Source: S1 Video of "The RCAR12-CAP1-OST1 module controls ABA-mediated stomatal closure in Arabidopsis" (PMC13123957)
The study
The authors ask how the drought hormone ABA is linked to actin organisation in the guard cells that open and close stomata, and what cyclase-associated protein 1 (CAP1), an actin-binding protein, does there. They compare wild-type plants, a cap1-1 mutant and plants overexpressing CAP1.

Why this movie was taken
It is the wild-type (Col-0) reference for companion movies of the other two genotypes. The plants express Lifeact-GFP from a ubiquitin promoter (green, labels filamentous actin). Rosette leaves from 3 to 4-week-old plants were kept in stomatal opening buffer, then imaged on a spinning disk confocal with a 60x oil objective; the text cites these movies for normal conditions, apparently without ABA or drug. Single panel, 12 frames. The red printed clock runs from 0 to 22, about 2 per frame; its unit is not printed, probably seconds. No scale bar is visible.

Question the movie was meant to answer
How are actin filaments arranged in wild-type guard cells, and do they change, if at all, over this short recording?

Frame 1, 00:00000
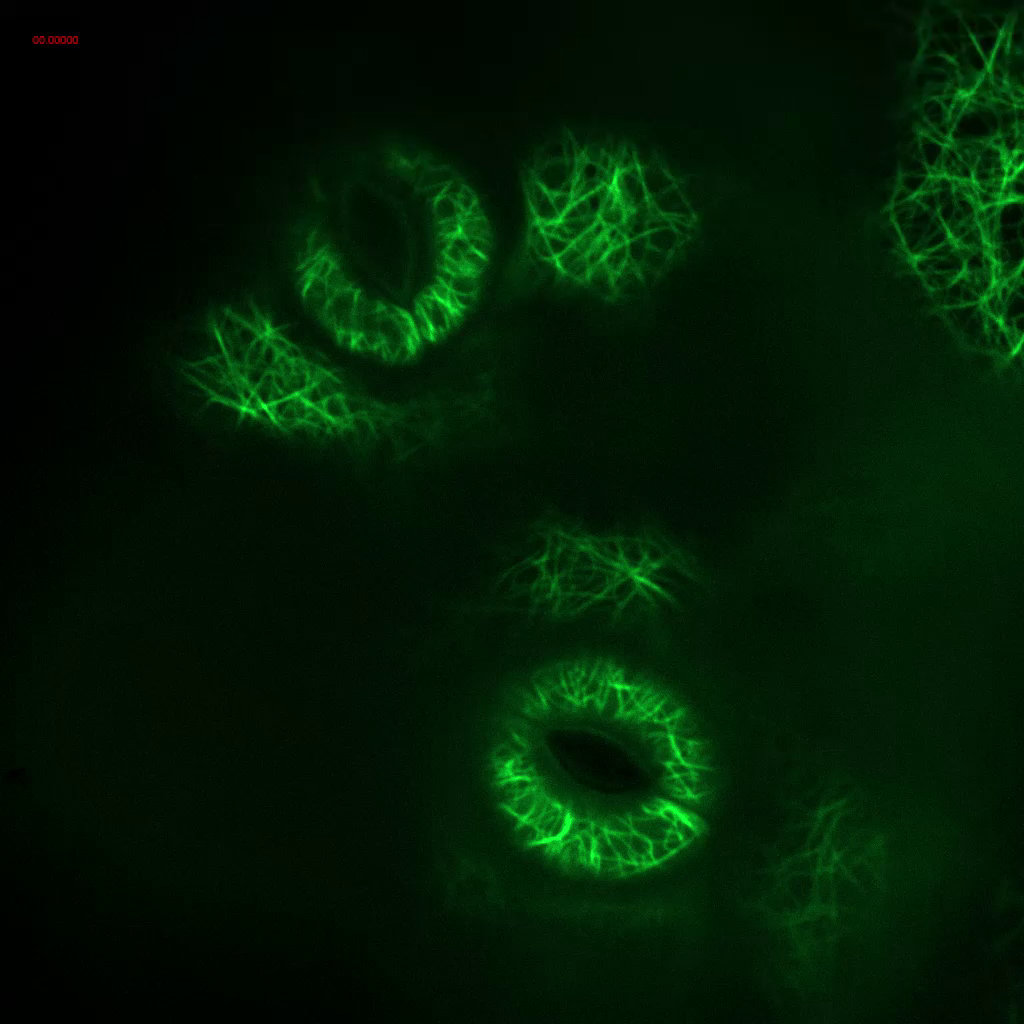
Two stomata sit among pavement cells in this leaf epidermis, and their guard cells hold the cortical actin array typical of an open pore. In each stoma, paired guard cells flank the pore. They take up ions and water and bow apart to open it; ABA drives ion loss, so they deflate and close it. In earlier work, guard-cell actin was mostly radial in open stomata and was reorganised during ABA-induced closure, probably influencing membrane traffic and ion channel activity. CAP1 should matter because CAPs in general help ADF/cofilin take filaments apart and recharge actin monomers with ATP for new growth. This wild-type recording sets the baseline for cap1-1 and the overexpressor.

Here Lifeact-GFP marks many short filaments and bundles running mostly across each guard cell, from the pore side toward the outer wall, with oblique links between them. The lower stoma has a clearly gaping, lens-shaped pore, consistent with opening buffer; the upper one is only partly in focus, so its missing filaments need not be absent. Neighbouring pavement cells instead carry a loose mesh with little common direction, visible as patches where their cortex meets the focal plane. So the radial order belongs to the guard cells. One frame cannot show how fast these filaments turn over.

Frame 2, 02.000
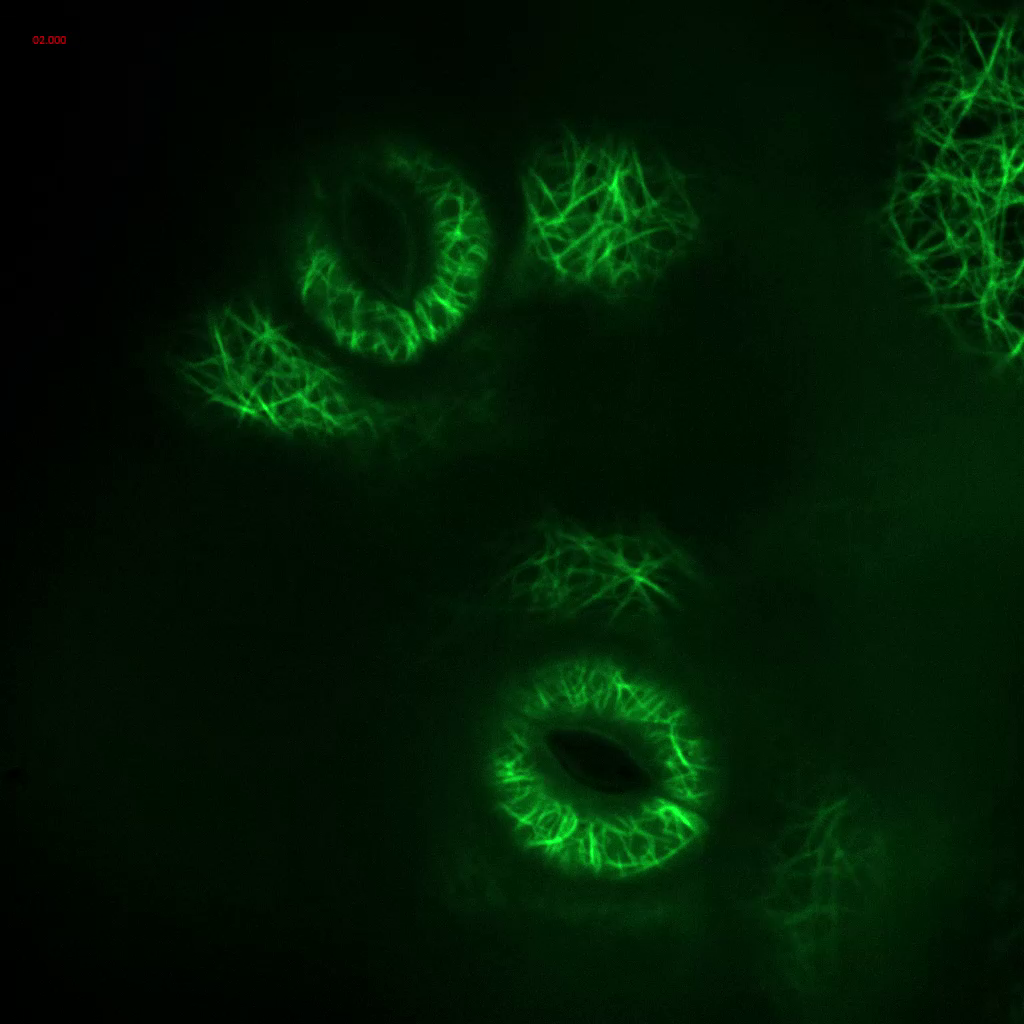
The guard cells keep their radial actin order while rearranging individual filaments within it. In the lower stoma, most cross-cell bundles can be matched between the two frames and the pore keeps its shape, so the stoma is neither opening nor closing measurably. One thick, curved bundle in the lower guard cell now splits lengthwise into several fine arcs that border a rounded loop, probably because its filaments unzip and slide apart, though severing or regrowth beside it could contribute.

The pavement cell next to this stoma retains its star-like convergence of bundles, but the finer strands around it have shifted. In guard cells of open Arabidopsis stomata, single filaments grow at about 0.4 µm/s, and those running along the cell are severed most often (PMC6600335); in hypocotyl epidermis growth is faster, 1.6 to 1.8 µm/s (PMC13280191). If the clock is in seconds, a guard-cell filament would therefore grow less than 1 µm between frames, so partial, local changes are what turnover should give. Two frames cannot separate turnover from myosin-driven sliding, or show CAP1's contribution.

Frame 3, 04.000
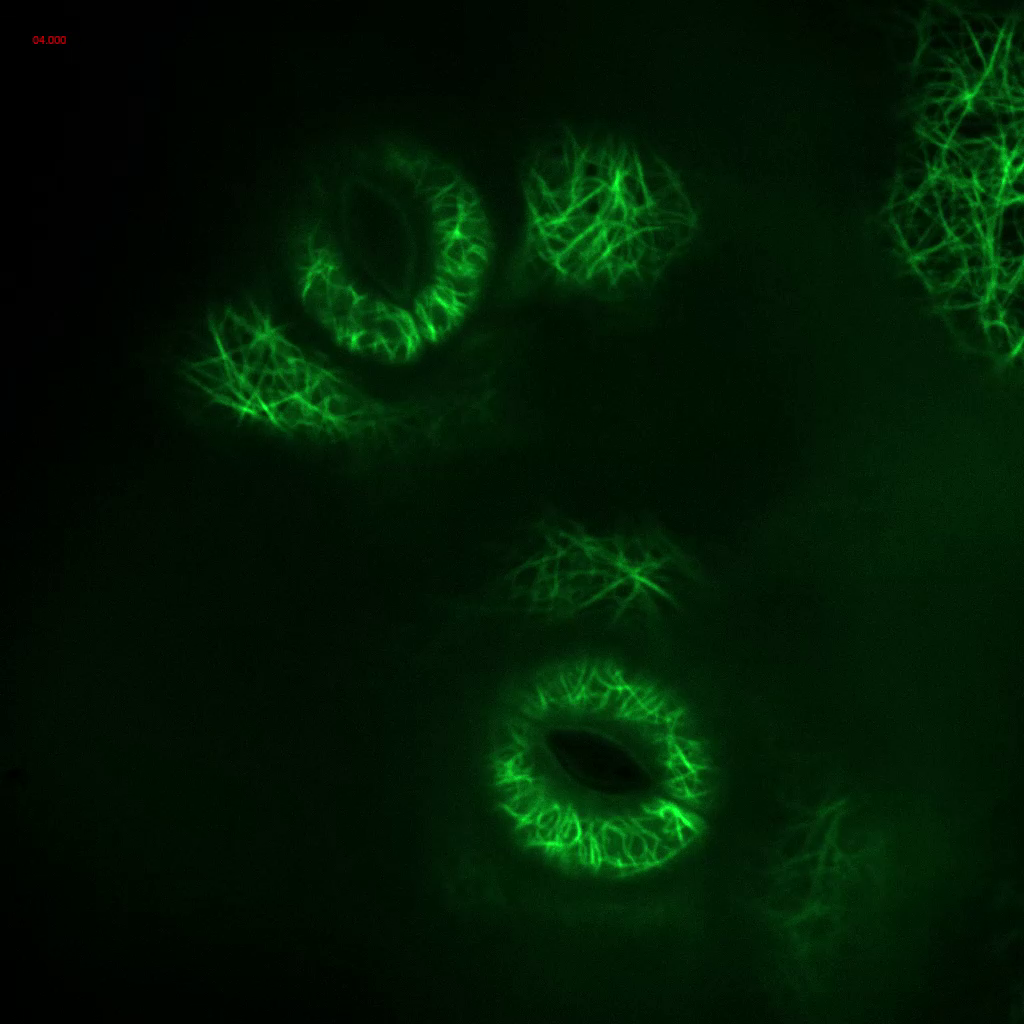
The guard cells go on remodelling single filaments while the array as a whole, and the pore, hold steady. In the upper stoma's left guard cell, a strand that crossed most of the cell width is reduced to a short forked piece near the pore side, and paired strands farther along that cell now look branched. In the facing guard cell, filaments converge on a brighter node. The lower stoma shows more curved strands and small loops between its cross-cell bundles. Severing and regrowth could explain the lost strand; the loops hint at filaments buckling under myosin pull or bending as they grow, though strands leaving the focal plane remain possible.

Pavement cells remodel too: the star beside the lower stoma keeps its centre while its arms change, and a small ring appears in the large cell at the field edge. Long-lived hubs with changing strands suggest that remodelling is local, so mean order can persist without fixed filaments.

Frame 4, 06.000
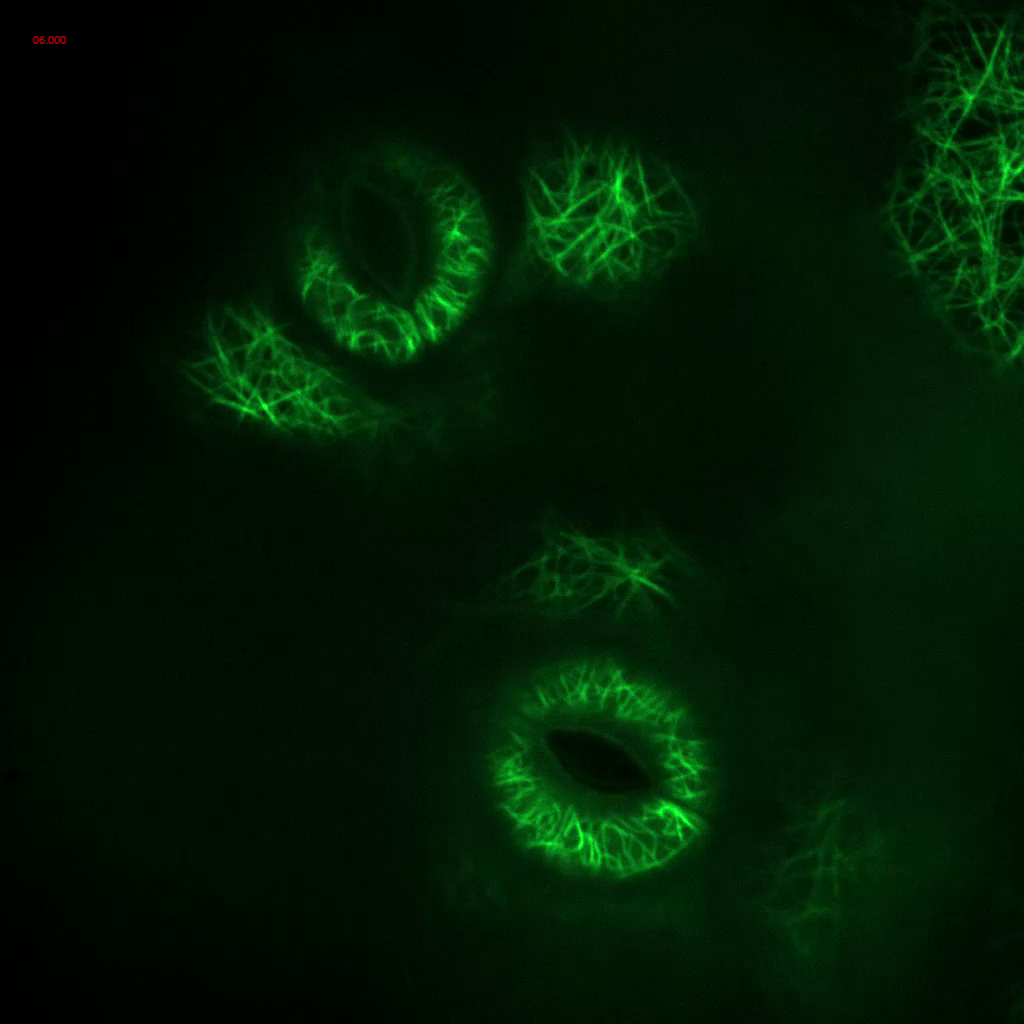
The guard cells continue to replace or reposition strands, and this time a strong one is affected. In the upper guard cell of the lower stoma, a bright strand running along the cell near one pole loses its continuity and becomes a zigzag of shorter, crossing pieces. Severing or sliding could do this, and it fits earlier work in which open stomata preferentially sever lengthwise filaments and bundle radial ones (PMC6600335). In the facing guard cell, the arcs left by the split bundle draw up into one strong strand bordering a closed loop. The pore is unchanged.

In the upper stoma's left guard cell, the short forked piece on the pore side now seems joined to a longer oblique strand, by regrowth, sliding or a filament re-entering the focal plane. The node in the facing guard cell stays put as its arms change.

The ring in the large pavement cell is gone, leaving strands and a bright crossing nearby. It was therefore short-lived, perhaps a curled filament that straightened or was severed, or actin around a moving organelle. The pavement star still holds its centre, supporting local remodelling around longer-lived bundles, probably stabilised by crosslinkers.

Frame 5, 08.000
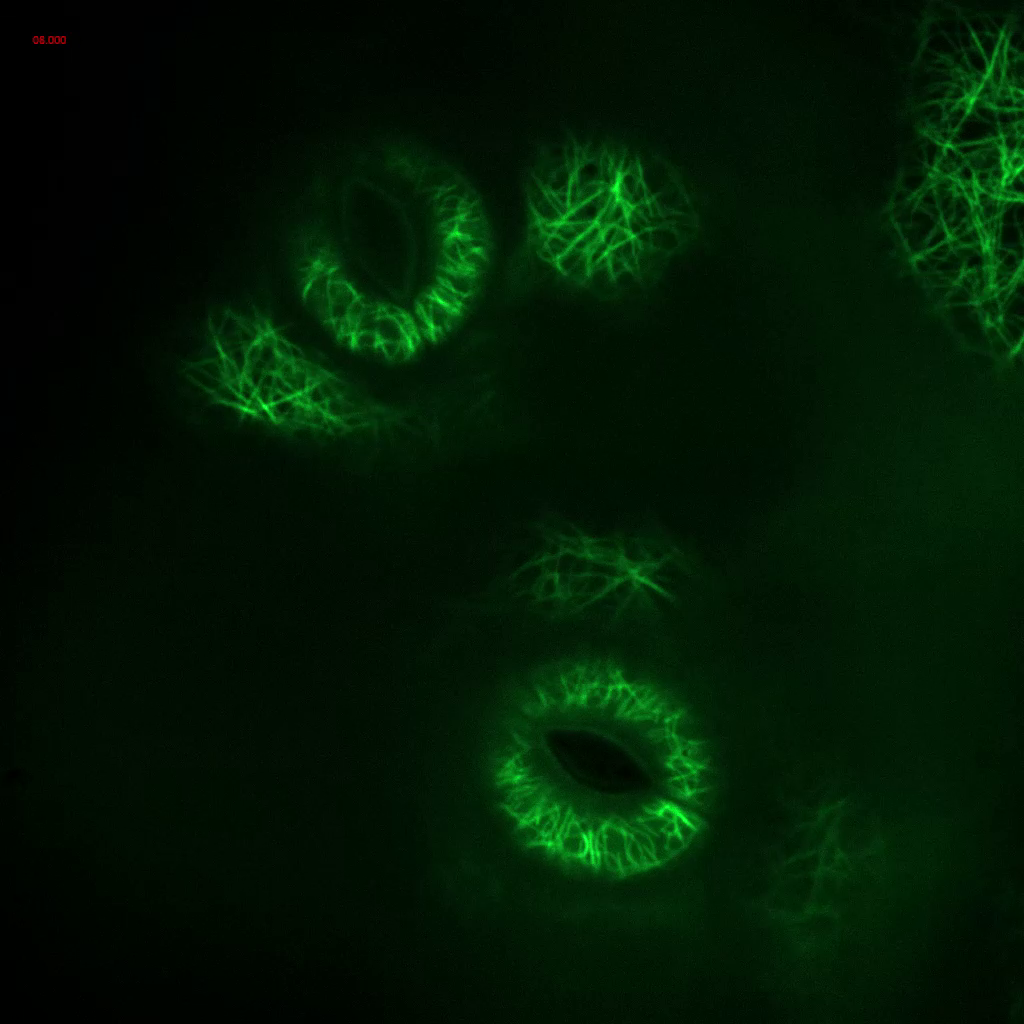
The guard cells keep exchanging fine strands around a stable framework, and neither pore changes measurably. In the lower stoma, the strong strand left by the split bundle shifts sideways and now leans against its cross-cell neighbour, forming a close pair with it. Its movement is too local for a focus change; filaments sliding sideways under myosin pull, or being zipped up by crosslinkers, would explain it.

In the upper stoma's left guard cell, the elongated strands at the upper limit of the visible array give way to a small star of short arms with one curved strand along the outer wall. Loss or severing of filaments, or their being drawn together at a junction, could do this, but the cell leaves focus here, so a small tilt could also hide strands. The arched strands near the pole and the facing cell's node persist.

The pavement star keeps its centre again, while a small closed mesh becomes clearer beside it. Thick bundles in the rounded pavement patch are also largely retained, so bundles outlast fine filaments in both cell types, presumably because crosslinking shields them from severing.

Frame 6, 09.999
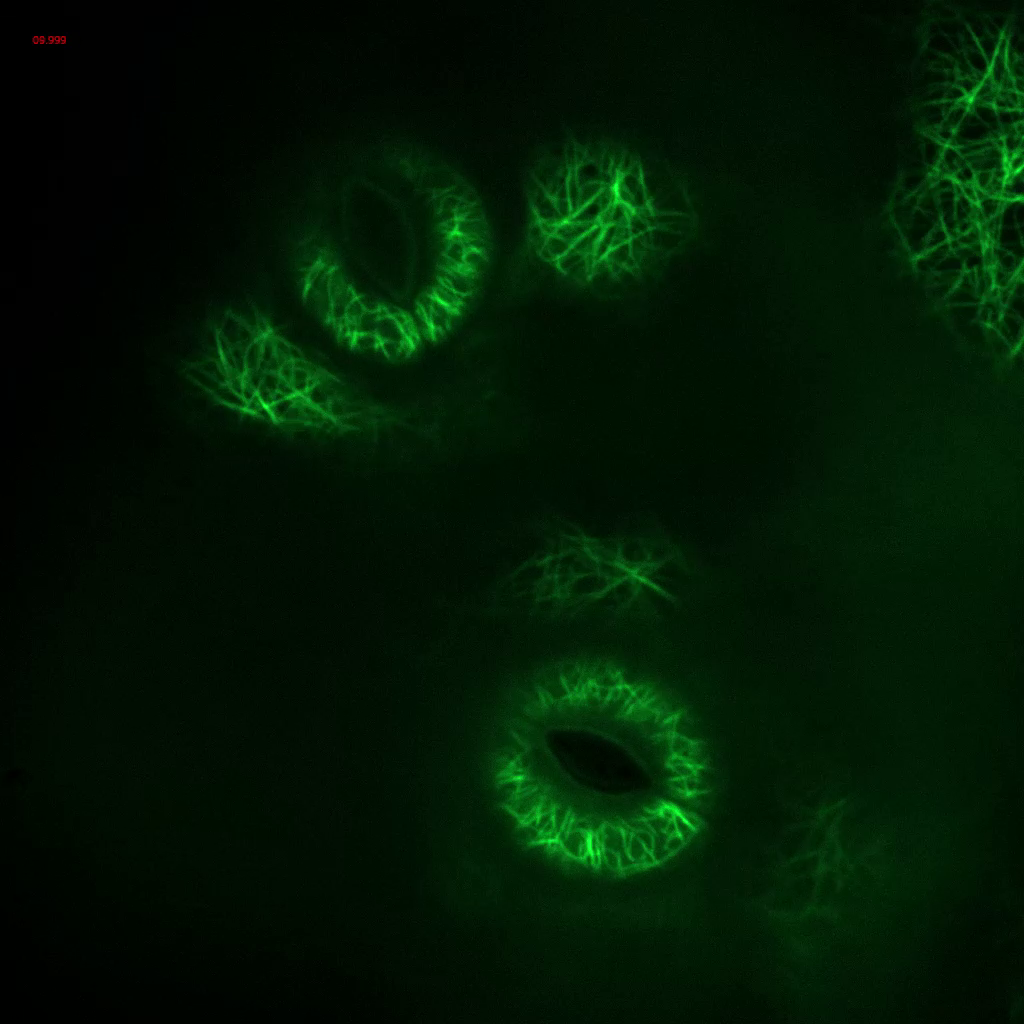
The guard cells keep reshuffling strands on a framework that now spans about 10 clock units, and neither pore has changed. In the lower stoma, the strand that had leaned against its cross-cell neighbour merges with it into one brighter strand, with a fainter one alongside. It brightens while the tissue around it dims slightly, so focus does not explain it; this looks like filaments zipping into a bundle, the fate earlier work found most often for radial filaments in open stomata (PMC6600335).

In the upper stoma's left guard cell, the small star has already lost most of its arms, leaving a fork: one strand beside the outer wall and another running along the cell. The star was therefore a brief crossing. The arched pore-side strand that joined the inner arm to the forked piece is gone, while a new link reaches from that piece toward the arches near the pole. The facing cell's node persists.

In the pavement cells, the star keeps its centre and its long straight arm, while the closed mesh beside it loosens. A thin strand now reaches across the margin of the rounded patch, by growth, sliding or entry into focus, while the patch's thick bundles stay.

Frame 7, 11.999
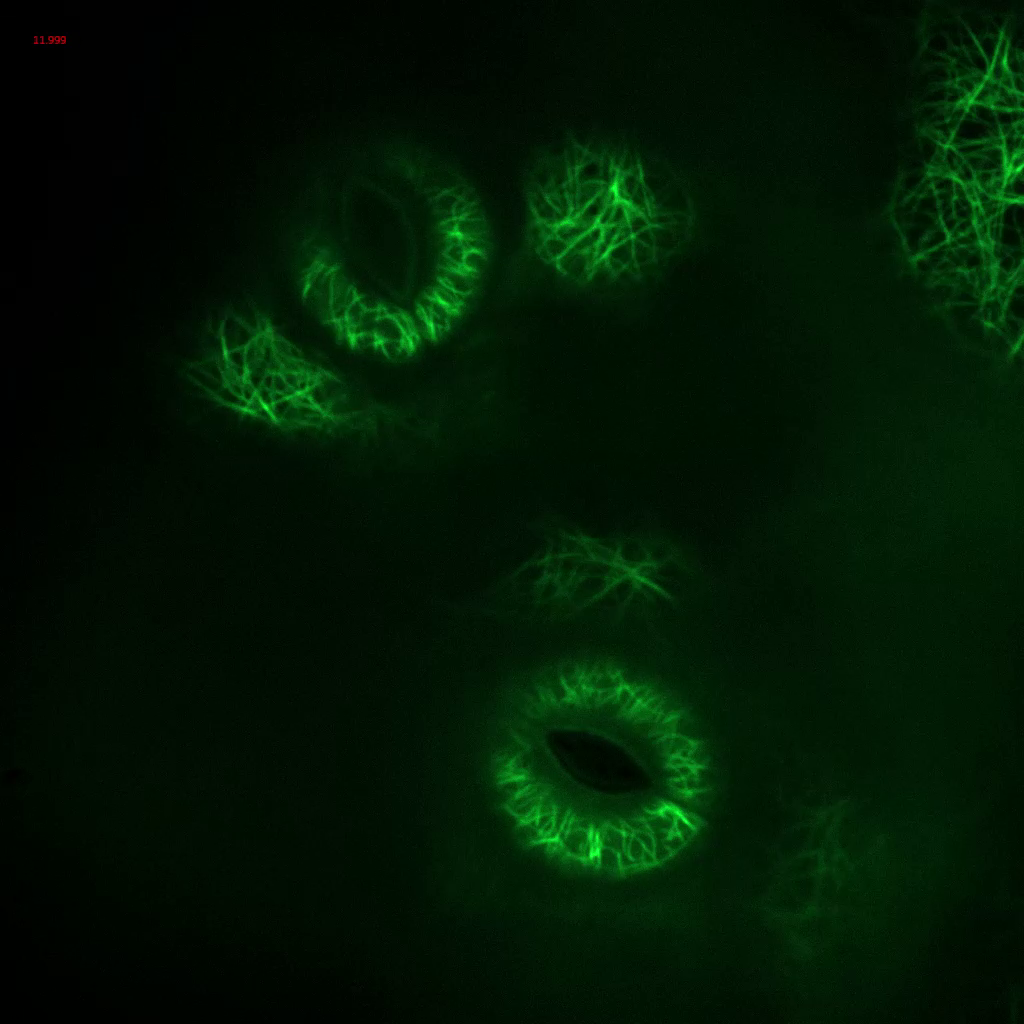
The guard cells are still trading fine strands within a lasting radial framework, and the unchanged pores show that this turnover needs no opening or closing movement. In the upper stoma's left guard cell, the fork survives, so it has outlasted the star it came from. Its inner arm keeps its length and only shifts slightly sideways, which marks it as a stable strand, not a growing one. The facing cell's node persists. In the lower stoma, the merged bundle again shows two parallel strands, joined near the outer wall, so the filaments are bundled only loosely or along part of their length. Rounded arcs beside it close into a clearer loop.

The pavement cell beside the upper stoma keeps its thick basal bundle, but its finer mesh is redrawn and the strands at its end nearest the stoma's pole are less extended. In the rounded patch, the thin strand crossing the margin has faded or moved, so it was brief, whereas the main bundles remain. Severing, sliding and loss of focus all remain possible.

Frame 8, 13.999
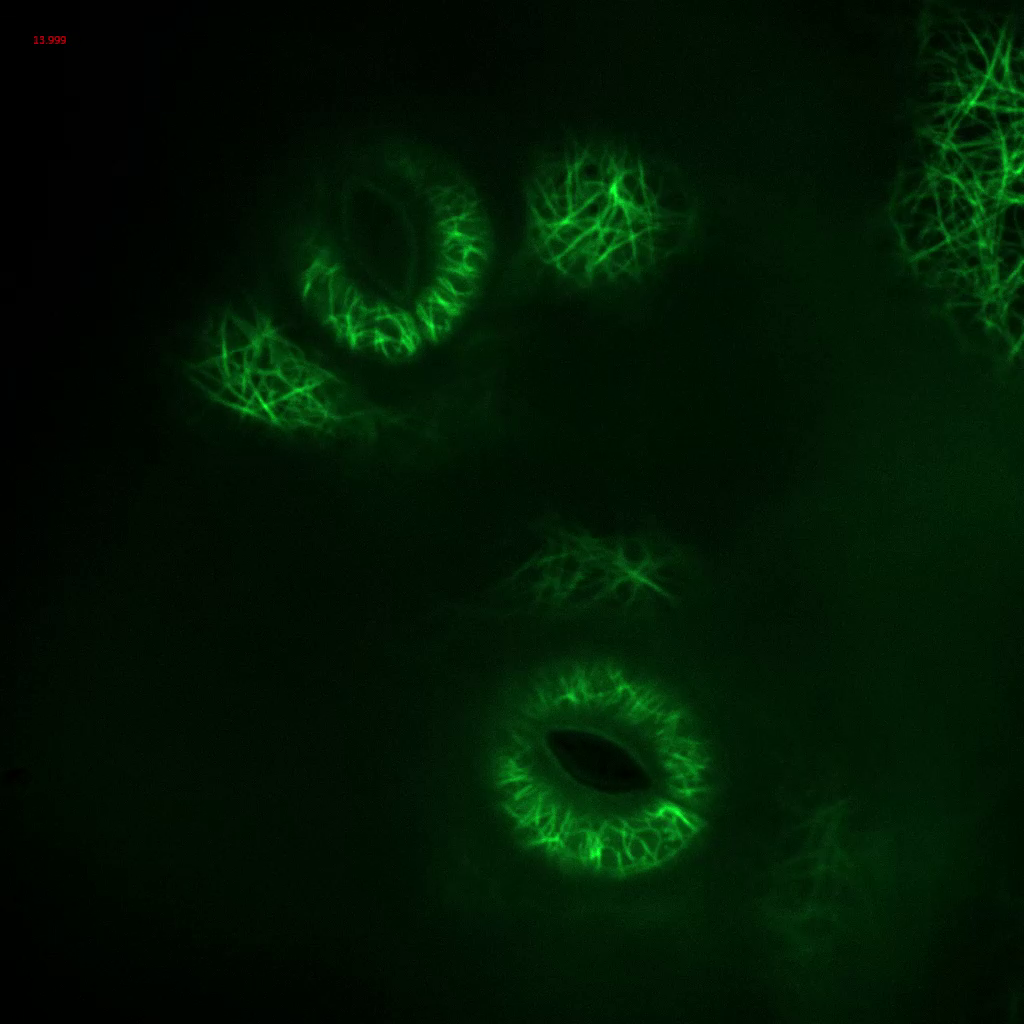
The guard cells hold their radial actin order and both pores stay unchanged, while neighbouring pavement cells do most of this interval's remodelling. In the upper stoma, the left guard cell's fork, the arches near the pole and the facing cell's node all persist, but one bent strand crossing the left guard cell becomes thicker, perhaps as filaments join it. In the lower stoma, the parallel pair now looks like a single piece about a third shorter and no brighter. The two strands may have zipped together and been trimmed at one end, though slight defocus could also hide their dimmer parts. The loops beside it remain.

The pavement cell beside the upper stoma opens its mesh into larger gaps bordered by fewer, clearer strands, as if fine filaments had been severed or gathered into bundles, while its thick basal bundle stays. The pavement star keeps its centre and straight arm, but its long arm on the opposite side fades and short arms now radiate around the hub. The stable guard-cell landmarks argue against a large focus shift, but not a local one.

